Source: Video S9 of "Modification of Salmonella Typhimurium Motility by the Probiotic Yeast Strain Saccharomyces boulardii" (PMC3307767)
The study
The authors add Salmonella enterica serovar Typhimurium to human colonic T84 cells, with or without the probiotic yeast Saccharomyces boulardii, film the bacteria by time-lapse video microscopy and track individual bacteria by hand to measure the speed and straightness of their paths.

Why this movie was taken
It is the with-yeast recording of the flagella-deficient mutant strain M913 (fliGHI::Tn10); a companion movie shows the same strain without yeast, and others show the wild type, SL1344. Sub-confluent, exponentially growing T84 cells were incubated overnight with the yeast, then exposed to M913 for 60 min at 37°C. Single-panel phase contrast, 40× objective, no fluorescent marker. By the paper's measurements, yeast occur as single cells (about 40 µm² in area) or budding groups (up to about 247 µm²); Salmonella are far smaller (about 3 µm², measured in another condition). Frame interval is given only as below 0.1 s; no clock is printed. Scale bar 10 µm.

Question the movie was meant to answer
How do bacteria of this mutant strain move, at what speed and along what kind of path, when yeast are present with the T84 cells?

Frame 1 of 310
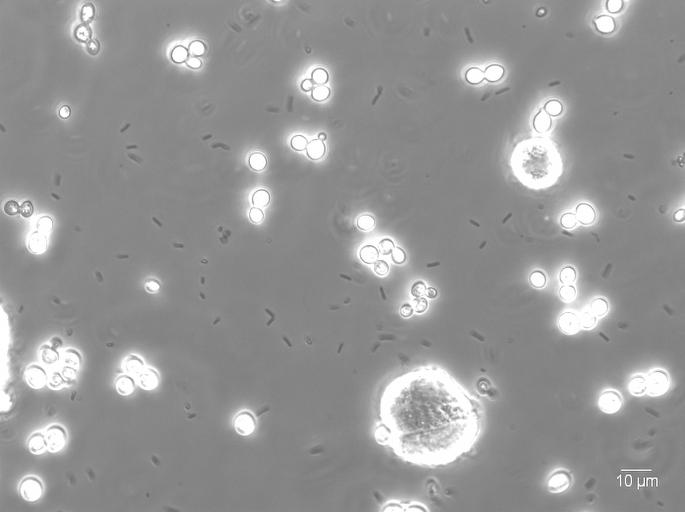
This is a three-way encounter between an enteric pathogen, a probiotic yeast and colonic epithelial cells. Wild-type Salmonella swims by rotating flagella, alternating straight runs with reorienting tumbles. M913 carries an insertion in fliGHI: FliG is a rotor protein that couples the motor to torque, while FliH and FliI serve the flagellar export apparatus, and SL1344 fliGHI mutants are reported to express no flagella and not to swim [PMC3406100]. These bacteria should be left with Brownian jiggling, rotation and drift with any fluid flow. The movie asks whether that holds with yeast present, since yeast could also hinder bacteria physically or bind them.

For now the bacteria are short rods scattered singly through the fluid at different depths, many sharp and others blurred. A few are joined end to end or bent into a V, probably dividing pairs. The S. boulardii are mostly highly refractile, in budding pairs and clusters; a few greyer, granular ones may be damaged or dead. Two large, rounded, granular bodies are probably T84 cells or small clumps, not spread flat, and yeast touch both; the edge of a third large body shows at the field margin beside the large left-hand yeast cluster. Most bacteria lie free of yeast, though one rod meets a single yeast by its end and another meets the right-hand yeast stack, which could be adhesion or chance. A single frame cannot show motility.

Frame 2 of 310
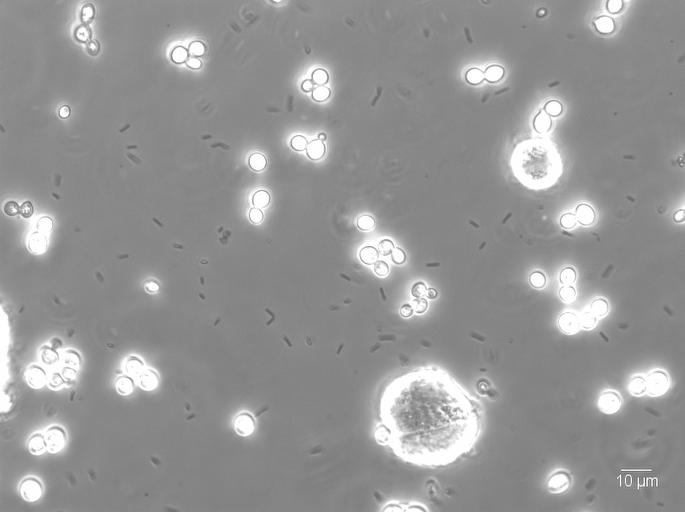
The M913 bacteria hold their places over this first interval, with no sign of self-propulsion. Bacteria, yeast and T84 bodies all jump together by about 0.1 µm, which is the field shaking rather than motion of the cells. Relative to the T84 bodies, individual rods can be matched one to one and typically shift only about 0.2 µm, a small fraction of a body length, in no shared direction. Some turn slightly: the rod beside the granular yeast group now lies more nearly level. Small, uncoordinated shifts and rotations like these are what thermal collisions with water would give a micrometre-sized rod without flagellar thrust.

Flagellated Salmonella is reported to swim at about 25–55 µm/s [PMC3406100], or 2.5–5.5 µm in 0.1 s, a body length or more. Almost every rod moves less than half a micrometre, but the interval is known only as an upper limit, so one step is weak evidence; longer tracks must show whether displacement accumulates.

The V-shaped pair stays joined, and the rod touching a single yeast remains in contact, but neighbours free of yeast barely move either, so this does not yet show adhesion. The yeast and T84 cells show no change of their own.

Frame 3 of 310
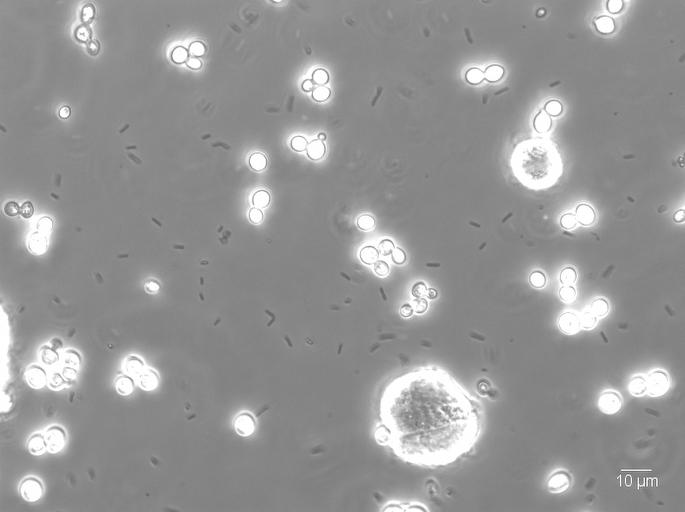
The M913 bacteria again go nowhere, and the movement they do make looks thermal. Rods in open fluid stay almost in place but change angle independently: one short rod below and left of the two-cell yeast bud turns nearly level, while two small ones below it, lying end to end, swing closer to a single line. For a rod 2–3 µm long in water, diffusion alone should give a few tenths of a micrometre of displacement and roughly ten degrees of rotation in 0.1 s. The typical step here is smaller, about 0.2 µm and 5–6°, as expected if the interval is well under 0.1 s or if drag from the nearby substrate slows the rods. A flagellar motor would instead add displacement along the rod's long axis, and no rod shows that.

A small clump of bacteria in the same region keeps its place and shape; its members are probably attached to each other or incompletely separated. The V-shaped pair and the rod touching a single yeast also keep their contacts. Since bacteria far from yeast are just as static, yeast binding is not needed to explain the lack of travel.

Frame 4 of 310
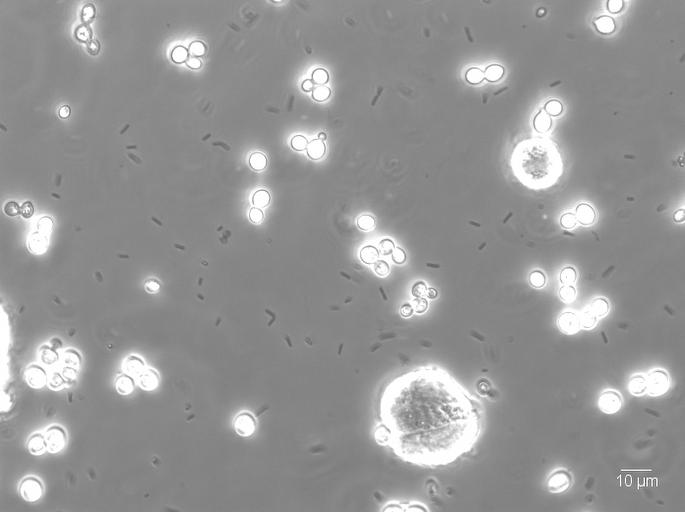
The M913 bacteria keep turning without travelling, and some of that turning is out of the focal plane. Between the large left-hand yeast cluster and the three-cell cluster beside it, a bacterium first seen as a short dark body has become, over the last two intervals, a ring with a bright centre in nearly the same place. It has probably tipped end-on, although a small change in depth could contribute. Near the smaller T84 body, another rod turns almost level, while the rod beside the granular yeast group, level a frame ago, now slopes slightly. These bacteria rotate independently and their centres barely shift, typically about 0.2 µm, which fits thermal torque on freely suspended rods rather than flagellar thrust or flow.

This tumbling also suggests that at least some bacteria are not stuck flat to the substrate, so surface attachment does not readily explain their lack of travel. The rod touching a single yeast stays in contact, still no proof of adhesion, and the yeast and T84 cells do not visibly change.

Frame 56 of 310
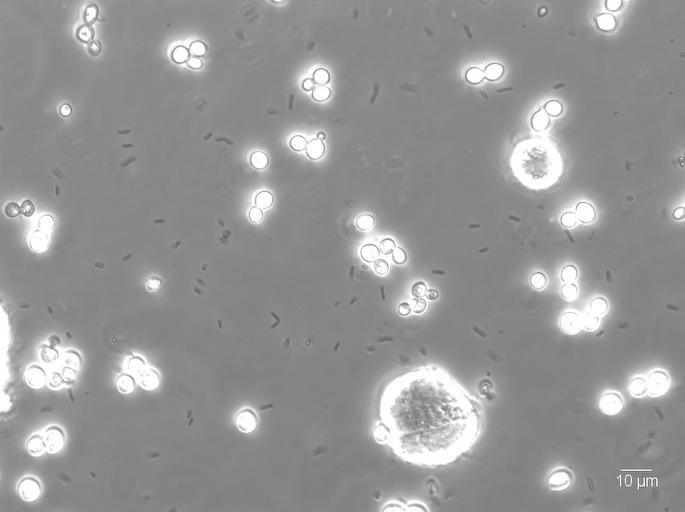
Over 52 frame intervals, at most about 5 s, the M913 bacteria have partly lost their orientations and wandered only about half a body length, which is how Brownian rods behave. Rods that stay in view as rods have turned by about 28° at the median, and about a quarter by more than 45°. Of the three rods lying together left of a single yeast, one has gone from oblique to level and another has reversed its slope, while the middle one is level as before, and all remain neighbours. Matched rods in open fluid end about 1.4 µm away at the median, and 4 µm at most, in differing directions. A diffusing rod this size should cover up to a few micrometres in 5 s; a swimmer at 25–55 µm/s could go well over 100 µm. This is much stronger evidence against propulsion than the single steps, whose tiny displacements included field shake.

The V-shaped pair has moved as a unit with its bend unchanged, supporting a physical link. The rod beside the single yeast has pivoted toward level but remains close, compatible with end tethering or slow diffusion. That yeast has itself crept almost 1 µm, so it is not firmly fixed. The other yeast move less than about 1 µm, and the T84 bodies stay put.

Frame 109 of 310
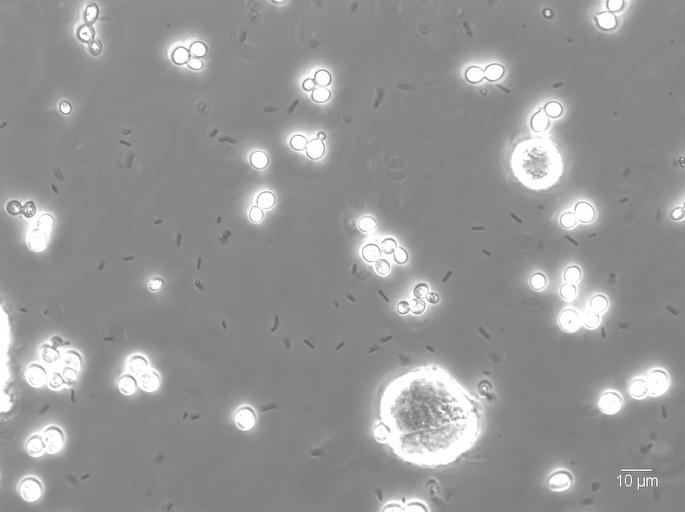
The M913 bacteria still only diffuse: another 53 intervals, at most about 5 s, have further turned them without carrying them across the field. The rod right of the granular yeast group has swung from nearly level to steep and moved about 3 µm, the largest shift among the rods I can match. A short rod farther right has reversed its slope almost in place. Individual directions differ widely, with at most a slight shared drift of about 0.4 µm toward the side of the right-hand yeast stack, so neither strong flow nor sustained thrust is present.

The V-shaped pair now looks like one steep, curved rod with a short, foreshortened lower cell. The V has probably begun to roll so that one cell points out of the focal plane, although straightening about a flexible division junction could also contribute. Below the upper budding pair, one rod has shrunk to a ringed spot, probably tipped end-on, so being near yeast does not stop it rotating. The rod beside the single yeast stays close, but similarly slow neighbours still make tethering unproven. That yeast has crept nearly 1 µm further in the same direction as before. Bacteria show no obvious gathering on yeast or T84 cells, and the T84 bodies do not move.

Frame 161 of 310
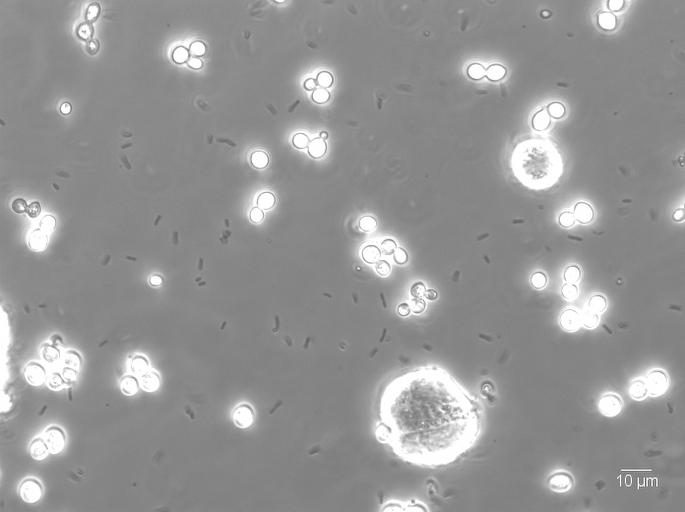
The M913 bacteria continue to diffuse without propulsion: over another 52 intervals, at most about 5 s, matched rods turn in varied directions and end only about 1–3 µm away. Even the rod right of the granular yeast group, among the farther movers, shifts about 3 µm. Beneath these individual wanderings the rods share a small drift of about 0.5 µm toward the side of the right-hand yeast stack, probably a very weak flow.

The rod beside the single yeast near the larger T84 body has swung steep and a gap has opened between them, which weakens tethering there. The yeast contributed to the separation, creeping almost 1 µm further and slightly away from the rod. Another rod keeps its end against the large yeast cluster, so local adhesion remains possible. The spot below the upper budding pair is again a level rod, supporting end-on tipping, and a compact dark body right of the small single yeast has resolved into two short rods that probably overlapped in depth.

The granular two-cell yeast has moved about 1.5 µm while the yeast touching it moves much less. It is probably loosely attached and itself thermally jostled, since a swimmer is not seen pushing it.

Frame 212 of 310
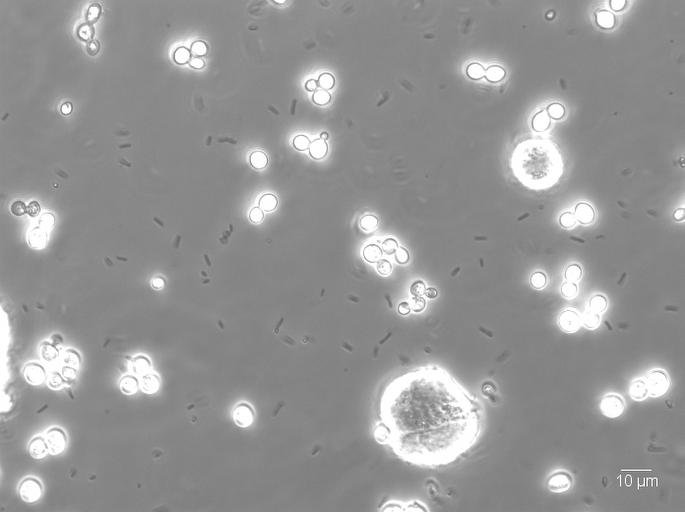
The M913 bacteria are still losing their orientation without gaining ground, as expected of freely suspended rods with no flagellar thrust. Over 51 more intervals, at most about 5 s, most rods I can match end within about 2 µm of where they were, in different directions. Below the central yeast, one rod has gone from steep to level and its neighbour from level to steep. Near the larger T84 body, another is fading into a ringed spot almost in place, probably tipping end-on. The reverse has happened right of the two-cell yeast stack: a bright-centred ring there has opened into a sharp rod within about 3 µm, so the same bacterium has probably tipped back from end-on.

The V-shaped pair shows one cell lengthwise with a ringed spot at its end, as if its second cell points along the line of sight. The small bacterial clump has not moved although free rods around it have, so it is probably stuck to the substrate. The rod at the large left-hand yeast cluster has changed angle but keeps its end close, compatible with tethering, though free rods travel hardly farther. The granular yeast pair has rocked toward level, supporting loose attachment. The T84 bodies are unchanged and other yeast shift by about 1 µm or less, with no obvious gathering of bacteria on them.

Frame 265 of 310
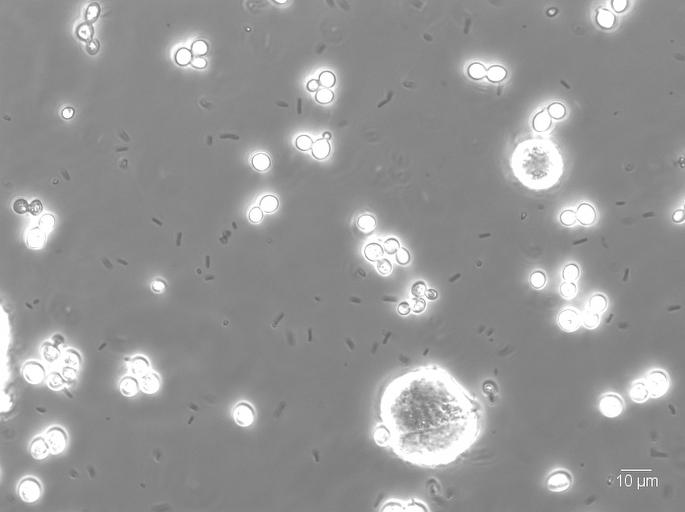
The M913 bacteria remain passive, with thermal motion carrying them little distance: over 53 more intervals, at most about 5 s, most rods I can match end within about 2 µm. Their individual directions vary, but together they drift about 0.6 µm toward the side of the right-hand yeast stack while the T84 bodies stay fixed, which points to a very weak flow rather than swimming. Tipping runs both ways. The ringed spot near the larger T84 body is now a steep, sharp rod within 1 µm of the same place, supporting the end-on reading, while a steep rod right of the lower granular yeast group has become a spot nearly in place. Beside that yeast group, another rod has swung from steep to level.

The V-shaped pair still shows one cell lengthwise with a small ringed end, which favours a bent pair rolled so that its second cell points along the line of sight. The bacterial clump again holds its place, and a rod remains at the large left-hand yeast cluster, so tethering there is still possible. Two single yeasts shift about 1–1.5 µm relative to their neighbours, probably jostled thermally on weak attachments.

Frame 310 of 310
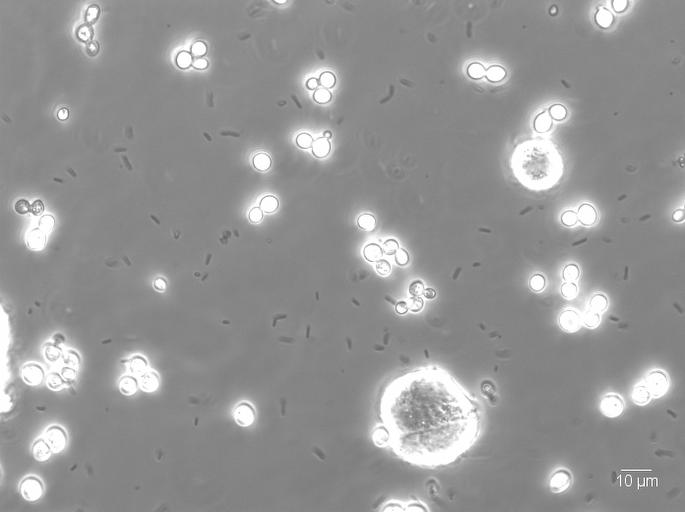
The M913 bacteria end the recording as they began, turned about by thermal collisions but not propelled. Over these last 45 intervals, at most about 4.5 s, the rods I can match end within about 2.5 µm, with only a slight shared shift of about 0.5 µm beneath their varied individual moves. The spot below the smaller T84 body is now a short rod almost in place, another end-on bacterium tipping over. The V-shaped pair again shows both cells at an angle: its second cell has swung back into view, which supports a bent pair that rolls. Left of the lower granular yeast group an L has formed, but its arms are two rods that lay apart earlier and have drifted end to end, so it is more likely a chance meeting than a flexible doublet.

The rod beside that yeast group has turned from level to oblique with one end close to a yeast, compatible with tethering but unproven. One single yeast shifts about 1.5 µm, again suggesting weak attachment.

Any speed tracked here would therefore largely reflect Brownian steps along crooked paths. Missing flagellar thrust suffices to explain this; any added effect of yeast needs the yeast-free companion movie.

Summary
Salmonella swims when flagellar motors turn helical filaments. Disrupting fliGHI removes a rotor protein and export components; such mutants express no flagella [PMC3406100], and M913 behaves that way from frame 1 to 310 (at most about 31 s). In single steps (frames 1–4) the rods shift about 0.2 µm and turn about 5°, independently. Over about 50 intervals they typically turn 20–30° and end 1–1.5 µm away, nearly all within 3 µm. Their mean squared displacement grows almost in proportion to time, as diffusion predicts. Rods also tip end-on and back, so many are suspended rather than stuck; a small bacterial clump that never moves probably is stuck. Over the whole movie the rods followed throughout end about 3 µm away; one rod beside the granular yeast group goes about 8 µm. Beneath this, the bacteria share a drift of about 1.5 µm toward the side of the right-hand yeast stack, and several yeast shift the same way while the T84 bodies stay fixed, so a very weak flow is likely. Several yeast creep 2–3 µm overall; one single yeast glides about 2.5 µm, across that drift, during the first half and then nearly stops. Bacteria do not visibly gather on yeast or T84 cells.

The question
M913 does not swim here. The bacteria rotate and wander diffusively along crooked paths: net displacement is only about a fifth of the path length even when the path is sampled every eight frames. No track makes a straight run longer than 10 µm, whereas the same search finds such runs in the wild-type companions with and without yeast, at up to about 5 µm per frame. The yeast-free M913 companion also has none, and its bacteria spread about as far over 53 frames (mean squared displacement about 2.8 µm², against 2.3 µm² here), if the frame intervals match. Yeast are therefore not needed to explain the lack of swimming; the small difference could come from depth, timing or crowding. The movie answers only partly in number: the interval is known only as an upper limit, so I cannot give an absolute speed, and frame-to-frame speed from Brownian motion depends on the sampling interval.

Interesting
Two rods keep contact with yeast throughout. One stays at the large left-hand yeast cluster, changing angle; another keeps an end at the lower right-hand yeast stack while pivoting widely and working several micrometres around its surface. A third, first beside the same stack, ends about 6 µm farther away. The first two may be tethered without flagella: Salmonella adheres to S. boulardii, with pili seen at the contacts, and mannose blocks their agglutination [PMC2811747]. Confidence is low to moderate, since free rods also linger. Compare escape times from yeast with those from inert beads, with and without mannose.

Yeast differ in mobility: one touching the larger T84 body stays put, a budding pair in open fluid pivots noticeably, and some yeast creep. This could reflect firmer adhesion to T84 cells than to the substrate. The movement is clear, the cause uncertain: diffusion or weak flow could move loose yeast. Track all yeast against tracer beads, and try gentle flow.

The V-shaped pair travels as a unit while its apparent bend changes. From about frame 120 to 265 one cell often appears as a ringed or bright spot at the end of the other, before the V returns, so a bent pair rolling out of the focal plane explains it at least as well as a flexible division junction. Membrane and septum labelling with three-dimensional imaging would distinguish these.

